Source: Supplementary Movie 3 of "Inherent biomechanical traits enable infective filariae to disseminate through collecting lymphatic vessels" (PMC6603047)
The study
The authors film infective third-stage (L3) larvae of Litomosoides sigmodontis, a filarial nematode of rodents, to learn how they move in and leave the skin. Most imaging is done in mouse ear skin; this movie is an in vitro companion experiment.

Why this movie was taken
Injecting larvae into ear skin leaves a fluid-filled needle pocket, and the authors wanted a simple model of a larva with or without matrix closely around it. Unlabelled larvae, some briefly paralysed with lignocaine (1 mg/ml, 10 min) and others left freely moving, were mixed into liquid rat-tail collagen I (2.4 mg/ml final). The gel set for 10 min at 37 °C and was covered with medium. A field chosen to include both kinds was filmed on a stereomicroscope (described as bright-field). Single greyscale panel, no fluorescent marker. Which larva had been paralysed is not labelled in the frames. The printed clock runs from 0 to about 4 min 43 s; the file repeats frames, with distinct images roughly 0.6 s apart. Scale bar 500 µm.

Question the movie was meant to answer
How does each larva move within the gel, and does its position change over time?

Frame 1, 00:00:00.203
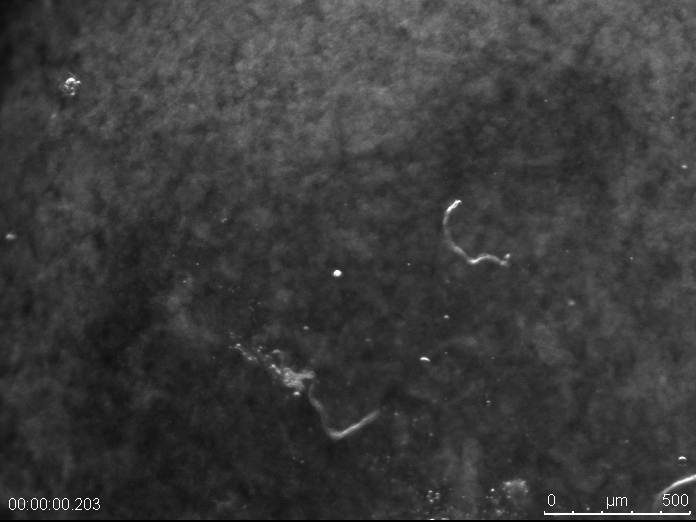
The system is a muscular parasite inside an artificial dermis: infective L3 larvae of a filarial nematode embedded in a collagen I gel. A nematode has only longitudinal body-wall muscle, working against pressurised body fluid and an elastic cuticle. Shortening one side while the other relaxes bends the body, and bends passed along it become thrust only if the surroundings resist them. The experiment probes that mechanical partnership. A larva stilled by lignocaine should let collagen set closely around it and then recover, whereas one that thrashes during gelling probably keeps a fluid-filled pocket open, like the needle pocket in skin.

At the start, two larvae lie well inside the field. A smooth, bright arc at the lower right edge could be part of a third, but also a fibre or the edge of the gel. The upper larva is held in a broad C with tighter bends and a hooked tip at one end; the lower one is sharply bent mid-body, and one end meets a clump of granular material that could be debris or disturbed gel. Only about 350–400 µm of each is traceable, less than I would expect for a whole L3, so parts probably lie out of focus. Bent postures fit either active contraction or a shape fixed during setting, so neither treatment nor head end can be assigned yet.

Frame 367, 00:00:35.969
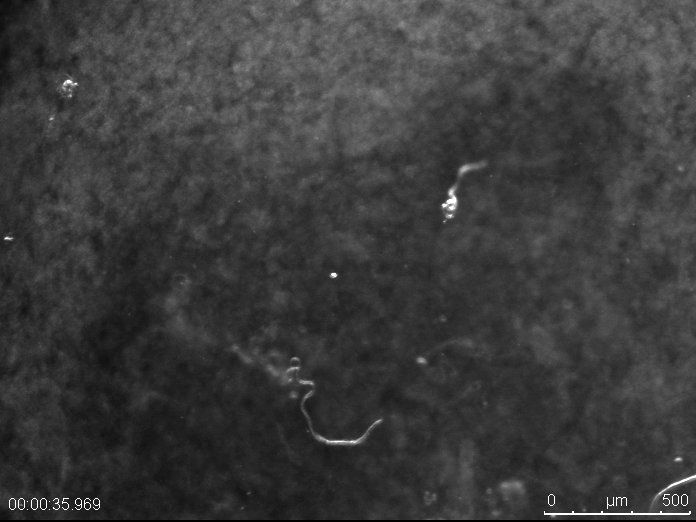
Both larvae are contracting actively, so any lignocaine block has worn off, but their bending has different results. The upper larva turns it into travel by the whole body. In the first 16 s its trailing end is drawn in about 180 µm along the lower arm of the C, largely following the body's own course. Tight, bright bends gather at the other end, and from about 15 s a slender leading end emerges beyond them. By 36 s the leading end reaches roughly 165 µm past the original visible end, and the trailing end is only a short stub behind the bends, some 240 µm from where it began. Both ends moving the same way suggests that the bends push against collagen that resists, probably with some movement in depth too.

The lower larva cycles through bent, S-shaped and nearly straight postures, yet stays beside the same granular clump. Its bends probably slip in a fluid-filled space. More of it is traceable at the end, partly because focus shifted, which supports the idea that length was hidden. My guess is that the upper larva was the paralysed one, though half a minute is thin evidence. The bright arc at the edge of the field does not move.

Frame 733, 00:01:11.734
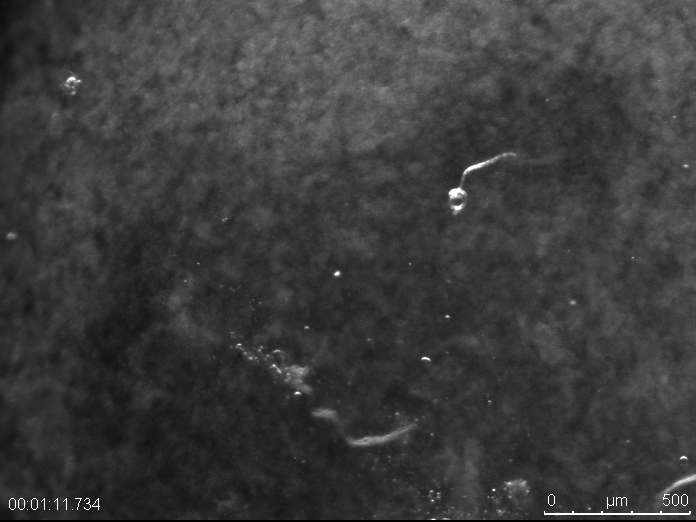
The upper larva now seems to be drawing its body through its tight bends. Its looped part stays within roughly 15 µm of one spot while the slender end creeps on by about 90 µm, all of it by about 1:03, and then stalls. The stacked bends meanwhile open into a ring and dim somewhat. At about 0:55 a short stub, probably the rear end, swings out from the ring and then shortens. A rear end that shortens as the leading end advances favours length being fed through the loops, through bends that grip the collagen. Some of the gain could still be body tilting into focus. A bend that keeps its place is what resistant gel should allow, and it is known from other undulating nematodes that thrust depends on such resistance: a worm crawling on agar hardly slips, but one in liquid slips greatly [PMC2430527].

The lower larva keeps flexing between S-shapes and shallow arcs. Its far end swings and ends about 110 µm farther out, but much of that comes from the folds beside the granular clump opening up. Its visible body now lies slightly clear of the clump, so small displacement is possible, but sustained travel is not shown. Its broad blur partly reflects changing focus. The treatments remain unproven.

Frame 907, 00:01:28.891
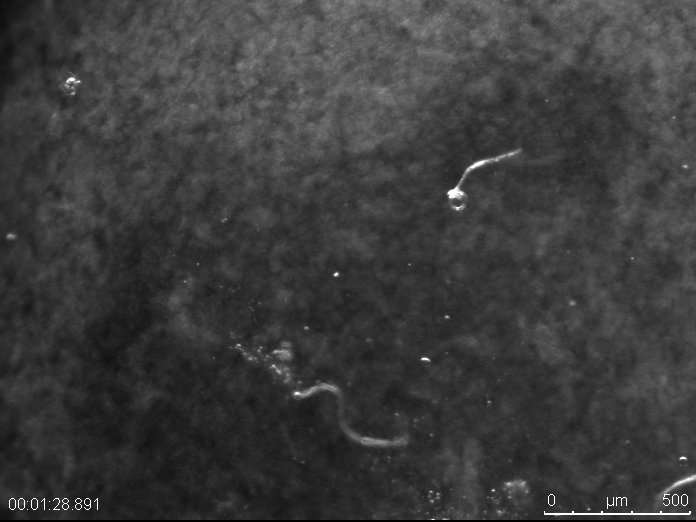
The two larvae keep spending similar muscular effort with unequal results. The upper larva still holds its loop on the same spot while its slender end creeps out by roughly another 25–30 µm, somewhat slower than before. The short stub that projected beyond the loop is drawn in by about 1:20 and stays in. Advance at one end with withdrawal at the other favours the body sliding through a bend braced against collagen over mere tilting into focus, though the stub could also have left focus.

The lower larva bends faster and more widely: it flattens to a shallow wave, then throws a deep S by 1:29, but its far end only swings and finishes slightly drawn in. Bends that sweep sideways without progress fit slippage in a fluid pocket. Its body again reaches the granular clump, so the earlier gap was probably out-of-focus body rather than displacement. A blurred mass within the clump changes shape repeatedly; it may be more of this larva, coiled, or loose material it stirs.

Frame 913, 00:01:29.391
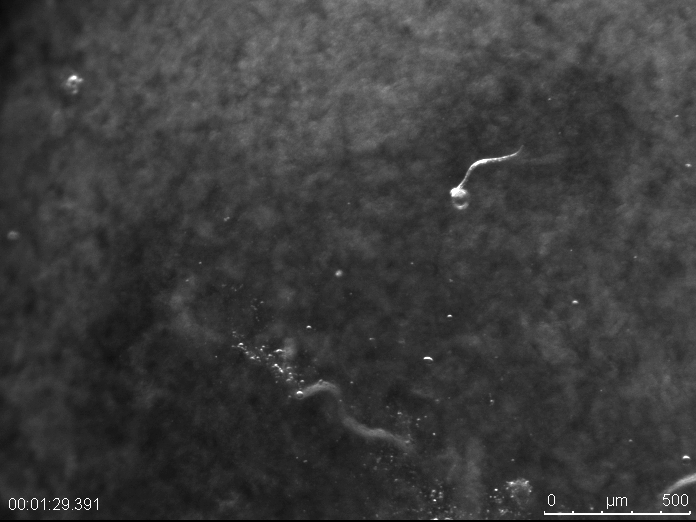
The lower larva unbends its deep S within half a second, too quickly for gel to creep around it, so the muscle on each side is probably switching between contraction and relaxation with little resistance. The trough of the S rises by roughly 40 µm and the far end swings from upturned to downturned, while the end beside the clump stays put. This is again bending without travel, as expected in a fluid pocket.

Focus also shifted, sharpening the granules as the larva and the mass within the clump blurred together. That mass therefore probably lies nearer the larva's depth than the granules do, which slightly favours coiled body over loose material. The bright spot at the near end now resolves as a round granule or bubble, so it may not be the body's true end.

The upper larva's loop keeps its place relative to the surrounding debris. Its slender tip now hooks sideways by about 15 µm, perhaps probing the collagen, though sharper focus may simply reveal more of it.

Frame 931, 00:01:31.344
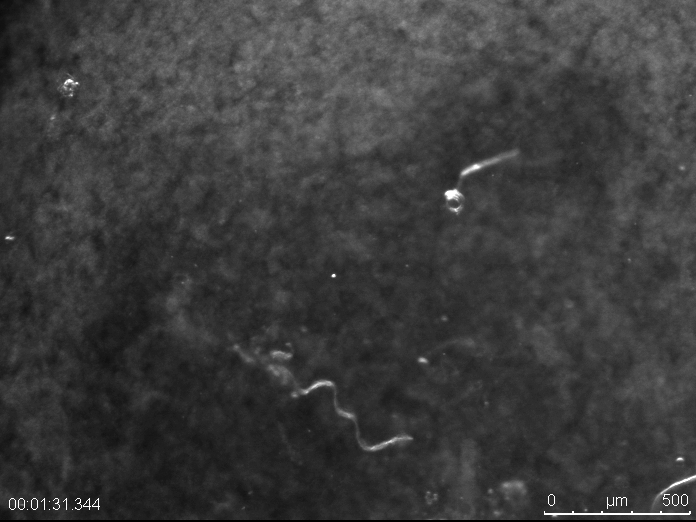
The lower larva keeps bending without travelling. Within 2 s its shallow wave deepens into a steep zigzag of alternating bends, so neighbouring stretches of muscle are probably contracting on opposite sides. Its far end, allowing for the small image shift, stays within about 40 µm, so this is still no net progress. Focus has dropped onto the body, exaggerating the contrast but revealing its true slenderness. About 570 µm is now traceable, and a fainter strand plus a curved piece lie where the granules were. The larva therefore probably continues past the clump, at a different depth from the granules, which blur as the body sharpens. That gives nearer 800 µm, plausible for a whole L3. This favours body over stirred material, and makes the earlier "near end" probably only a mid-body point.

The upper larva did not measurably advance; it moved only with the surrounding debris. Its loop sharpens as its slender end blurs, so the body runs obliquely in depth, and the ring is perhaps a coil seen end-on. The tip's hook is no longer resolved, so probing remains unproven.

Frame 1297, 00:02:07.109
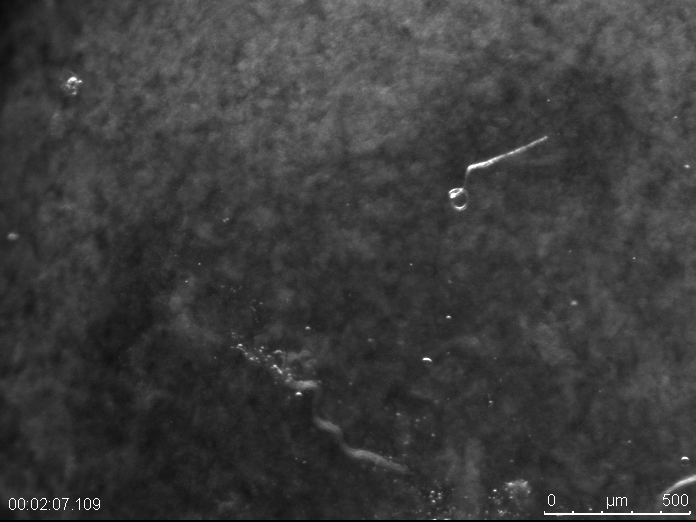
The upper larva advances again, slowly and then in a burst. Its slender end gains only about 30 µm by 1:55; then, between 2:01 and 2:07, it extends roughly 40 µm beyond a nearly stationary kink while the loop stays put relative to the debris. Focus changed before that last stretch and is similar at both of its ends, so this gain is hard to blame on sharpening. The coil loses about a third of its brightness over the same seconds and thins to a more open ring. Body is therefore probably being fed out of the coil through bends braced against the collagen. Some straightening may contribute.

The lower larva unfolds its zigzag, and its far end swings sideways by about 110 µm but stays much the same distance from the granular clump. Between 1:43 and 1:55 its body runs visibly into small, changing coils there, which strengthens the hidden-body reading. The round granule separates from the body, so it was not a body end. Vigorous bending without net travel still suggests slippage, though its treatment remains unproven.

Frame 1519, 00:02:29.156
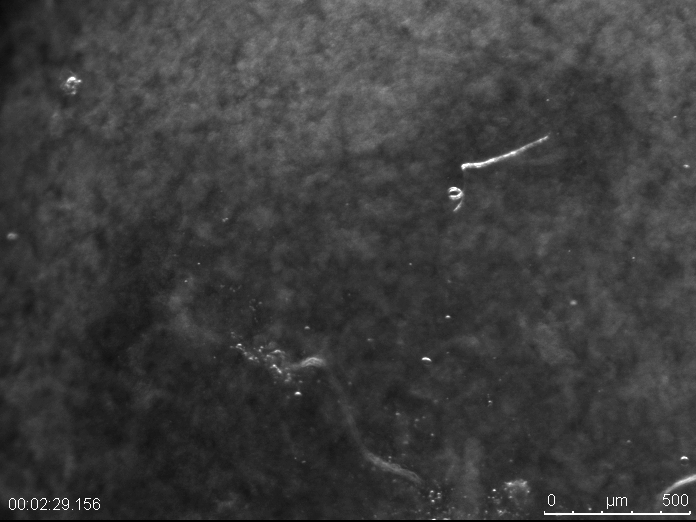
The upper larva has slowed and is reshaping its rear more than advancing. Its slender tip gains only about 20 µm in 22 s, after the burst that ended at 2:07. From about 2:18 the kink behind the straight part sits roughly 15 µm farther back, so this bend is not a rigid anchor. The ring meanwhile narrows and opens into a "9" with a short free stub, whose free end moves a short way round the former ring. The stub is probably the rear end being drawn round the coil as the body slides on, though a coil tilting through focus could look similar.

The lower larva keeps reversing its bends in a few seconds. Its far end shifts outward by about 50 µm, but it goes out and back as the body straightens and refolds, so this is reach rather than travel. The coils beside the granules largely vanish at 2:14, when the body is straighter, and return by 2:22. Slack body is probably being exchanged with the visible part, consistent with a loose, fluid-filled space.

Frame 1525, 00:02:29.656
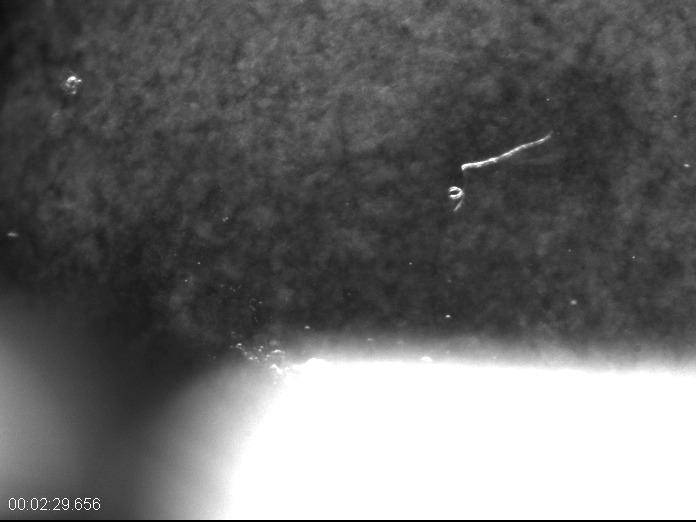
The upper larva's front stretch is flexing, but it is not shown to be travelling. In half a second the nearly straight segment beyond the kink takes on a shallow wave. The slender tip curves sideways and appears 5–10 µm farther, no more than it has wandered in the preceding seconds. The kink, ring and free stub stay put, as does the surrounding debris. Body-wall muscle along this segment is probably contracting on alternate sides, with the tip bending into the collagen ahead. So small a change may also be the tip coming into better focus.

Saturating glare, most likely from a change in lighting, hides most of the lower larva, so its absence is not a biological event. Its bend beside the granular clump still shows at the edge of the glare, essentially in its previous place, but its far end cannot be judged.

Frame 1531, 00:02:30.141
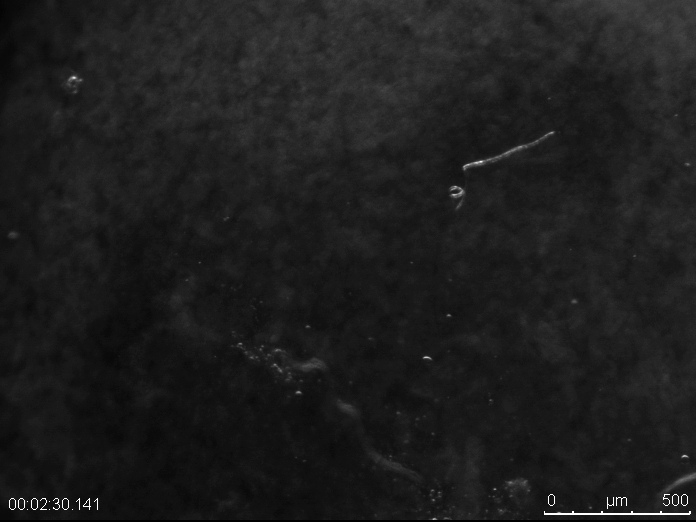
Neither larva travels measurably in this half second. The upper larva keeps its kink, ring and free stub in place relative to the debris. Its front segment holds nearly the same shallow wave, and after allowing for a small shift of the whole image its tip gains only about 5 µm, too little to separate from focus. The wave is therefore a held posture so far, and renewed advance remains unproven. Muscle along the segment may be keeping it braced between pushes.

The lower larva is visible again as the glare clears, confirming that it was only hidden. It runs from the granular clump through a bend and a long, shallow S, a more extended posture than its earlier zigzag. The bend beside the clump has not shifted, so the near part is staying put. The far end was hidden in the previous frame and is now blurred, so its reach cannot be read as movement over this interval.

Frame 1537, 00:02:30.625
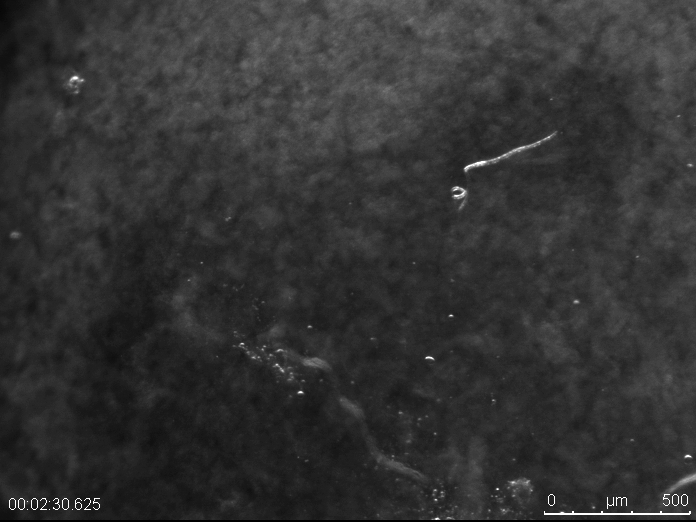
Neither larva visibly travels or changes posture in this half second. The upper larva's kink, ring, free stub and slender tip all shift by only about 5–8 µm, in step with the surrounding debris, so the whole image moved and the larva did not advance through the collagen. Its front segment has now kept its shallow wave for about a second. This fits steady muscle tone or a shape supported by the gel, and still gives no sign of renewed advance.

The lower larva also holds its long, shallow S, with the bend beside the granular clump in place. Earlier it unbent a deep S in the same length of time, so its bending is probably intermittent, with brief holds between strokes. Its far end is traceable perhaps 20 µm farther, but brighter illumination may simply be revealing more of the blurred body, so this is not evidence of travel.

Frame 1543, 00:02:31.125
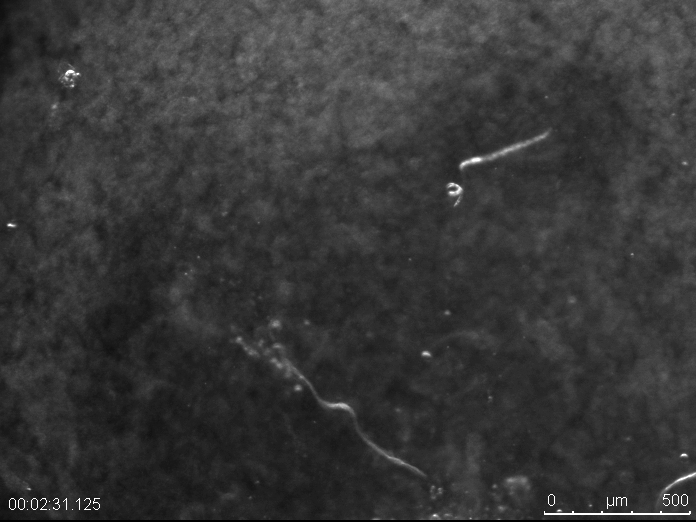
The lower larva ends its brief hold with a fast stroke. In half a second the bend beside the granular clump is lost: that stretch now runs nearly straight out of the clump into a shallow trough and a rounded crest. The body there has swept sideways by roughly 100 µm, far more than the small shift of the whole image. Body-wall muscle has probably relaxed on one side and shortened on the other, though two frames cannot distinguish local reversal from a bend passing along the body. The far half keeps nearly the same course and its end gains at most about 25 µm, while focus has also sharpened onto the body, so this is again bending without shown travel, fitting a loose, fluid-filled space. The bend I had described as staying put was only a temporary posture.

The upper larva keeps its kink, coil and stub in place relative to the debris. Its wave looks flatter and its tip slightly shorter, but both are blurred, so neither counts as withdrawal.

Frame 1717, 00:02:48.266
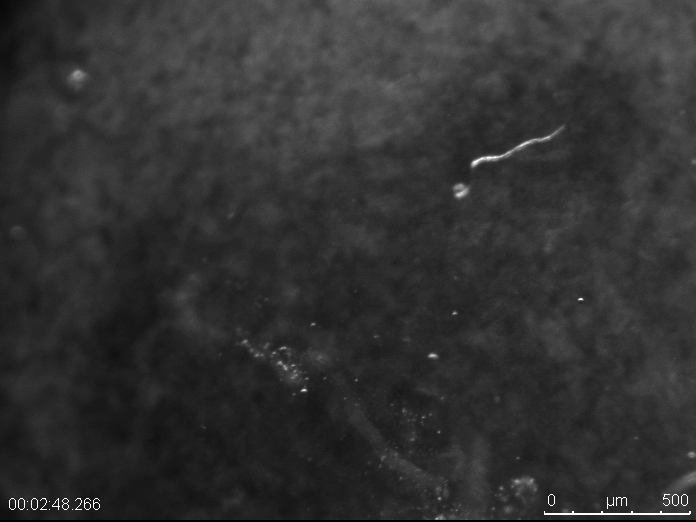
The lower larva keeps throwing fast, reversing bends without getting anywhere, while the upper larva stays largely paused. The lower body arches beside the granular clump at 2:34, packs into a zigzag by 2:37–2:40, is almost straight by 2:43 and deeply bent again at 2:45. Coils in the clump change with it, and its far end stays roughly where it was. This again fits muscle working against loose surroundings. Its near-disappearance at 2:48 is a focus shift; a broad blur still marks its course.

The upper larva's tip barely advances through 2:45, while its ring and stub fold into a compact, T-like shape at fairly steady focus. By about 2:47 the stub is no longer seen, so the rear end has probably been drawn into the coil, although focus is changing by then. At 2:48 the tip appears about 25 µm farther and the kink 10–15 µm closer to it, but refocusing could explain much of this.

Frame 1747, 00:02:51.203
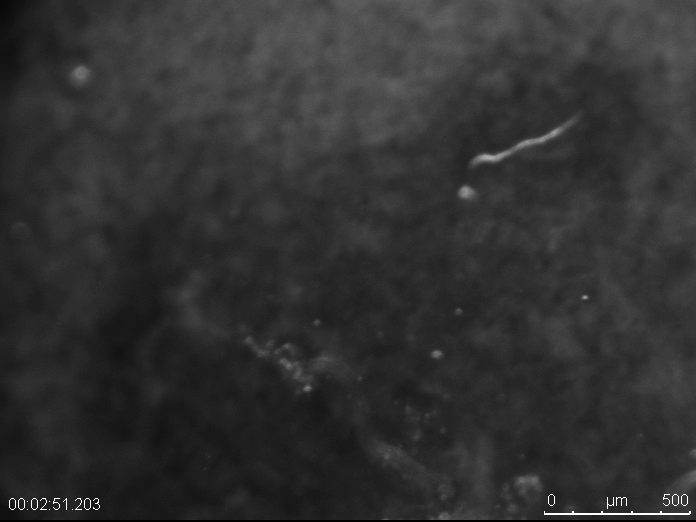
The upper larva is advancing again after its long pause. Its slender tip gains roughly 50–60 µm in 3 s relative to the debris, slowly at first and mostly in the last second. The debris and much of the larva blur over the same period, so sharpening is an unlikely explanation, although the tip tilting toward the focal plane could add some length. This suggests intermittent pushes, much like the earlier burst.

The kink stays within about 20 µm of its place, while the ring closes into a compact knot and shifts only about 10–15 µm. The undulations in the front segment also change shape, so muscle there is active. The larva is probably drawing body from the coil through bends braced against the collagen, though defocus could also fill in the ring.

The lower larva is too blurred for its stroke to be followed. An arch beside the granular clump becomes clearer as its middle stretch fades, so bending probably continues, but travel cannot be judged.

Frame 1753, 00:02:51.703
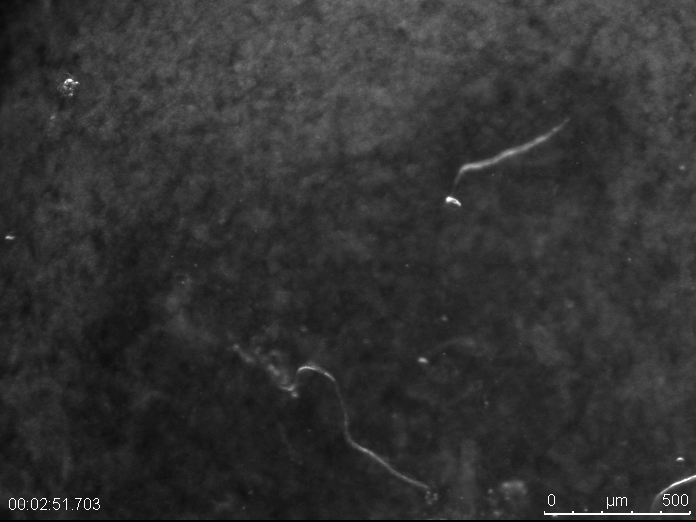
The upper larva's push has paused, but the ground it gained appears to hold. Its tip, kink and compact coil move almost exactly with the debris as the whole image jumps, leaving a tip change of no more than about 15 µm. The tip keeps its lead over the coil at a different focus, which strengthens the case that the last burst was real. The compact knot now resolves as a curved piece about 50 µm across, joined to the kink by a thin strand of body. The coil is therefore still bunched or seen edge-on, and blur had exaggerated how closed it looked. The strand fits the idea of body being drawn from the coil, although no feeding is visible here.

The lower larva is revealed by refocusing. It arches sharply beside the granular clump and then runs through a broad bend, with roughly 700 µm traceable. Both the arch and the far half match the earlier blur once the shift is allowed for, so it probably held this posture; neither a stroke nor travel is shown.

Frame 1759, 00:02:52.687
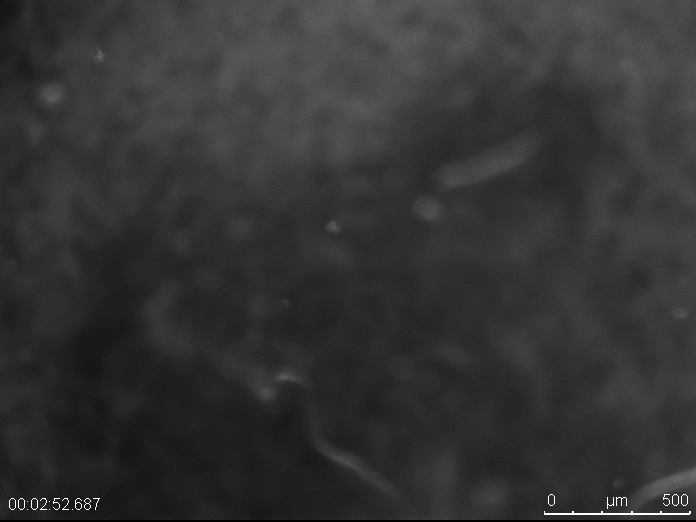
Neither larva shows a stroke or travel over this second, so both are probably between bouts of effort. The upper larva keeps its coil, kink and front segment in the same arrangement once the shift of the whole image is allowed for. Its tip looks slightly shorter, but its slender end is the first part that defocus would erase, so this is not withdrawal, and the last push shows no sign of reversing.

The lower larva keeps its arch beside the granular clump and the bend beyond it, extending its hold to about 1.5 s. It blurs much less than the upper larva as focus moves, so the two probably lie at different depths. Its arch and far half also stay clearer than the stretch between them, which suggests a body curving in three dimensions.

The broad, curved blur on the far side of the clump is no new part of this larva. It has lain there unchanged since the start while the body moved, so it is probably gel or debris that only looks continuous with the body when both are out of focus.

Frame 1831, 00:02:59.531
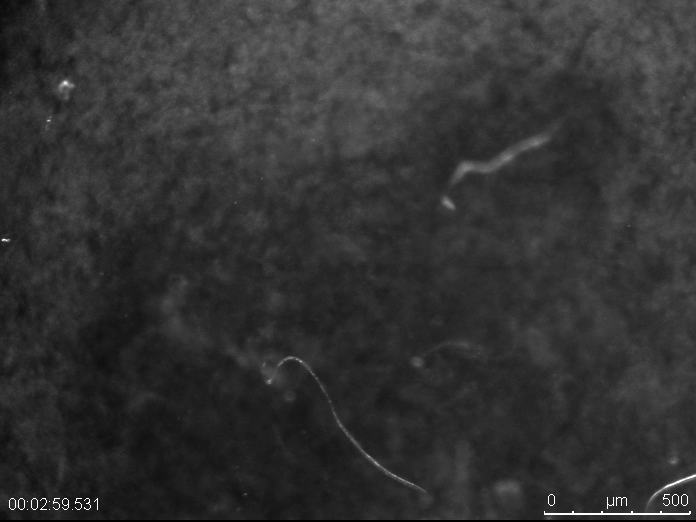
The lower larva breaks its hold with another stroke, then relaxes into a smooth S without leaving the clump. Within a second of 2:53 its far half folds into a sharp bend; by 2:56 the kink has moved about 130 µm toward the far end, and it then flattens out while the arch stays. A bend has probably passed along the body toward the far end, though a relaxing body that straightens could sweep the kink outward in the same way. The far end is drawn in by the fold and then reaches some 30 µm outward after 2:56, ending about where it was at 2:52, so it is not travel.

Sharper focus lets about 770 µm of this larva be traced, nearly a whole L3. The curved blur beyond the clump stays still and grainy through the stroke, which again sets it apart from the body.

The upper larva's progress cannot be judged while it is blurred. Its coil and kink keep their places relative to the debris once focus is steadier, its front stretch changes its undulations, and its longer-looking tip emerges gradually with refocusing. Its earlier gain shows no sign of reversing.

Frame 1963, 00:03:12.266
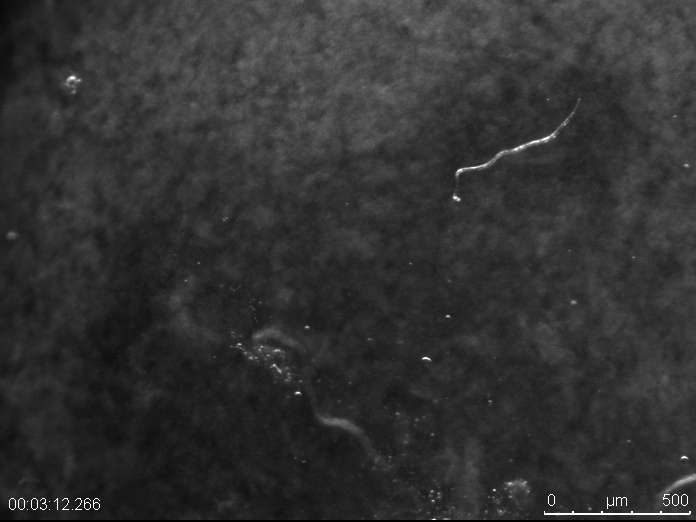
The lower larva throws deep bends again and loses ground. Within 5 s its far half folds, and the far end is drawn about 120 µm toward the clump. At 3:06, when the body is nearly extended again, that end is still drawn in and the arch at the other end lies some 90 µm farther back, so bending alone does not explain the shift. The larva has probably slid in loose surroundings, with some length taken up in the loops that appear beside the granules at 3:04 and 3:10. Sustained travel is not shown. The granules come into focus as this larva blurs, so its body probably passes above or below the clump.

The upper larva is active, not resting: its front segment alternates between nearly straight and wavy every few seconds, moving the kink back and forth. By the end its coil has dwindled to a small remnant on the old spot. Its tip ends about 50 µm farther than at the start, when blur may have hidden the slender end. It also lies about 60 µm beyond where it was last sharply seen, at 2:51. With the coil almost used up, real advance is likely, fed by the last of the coiled body, though its timing is hidden by the blur.

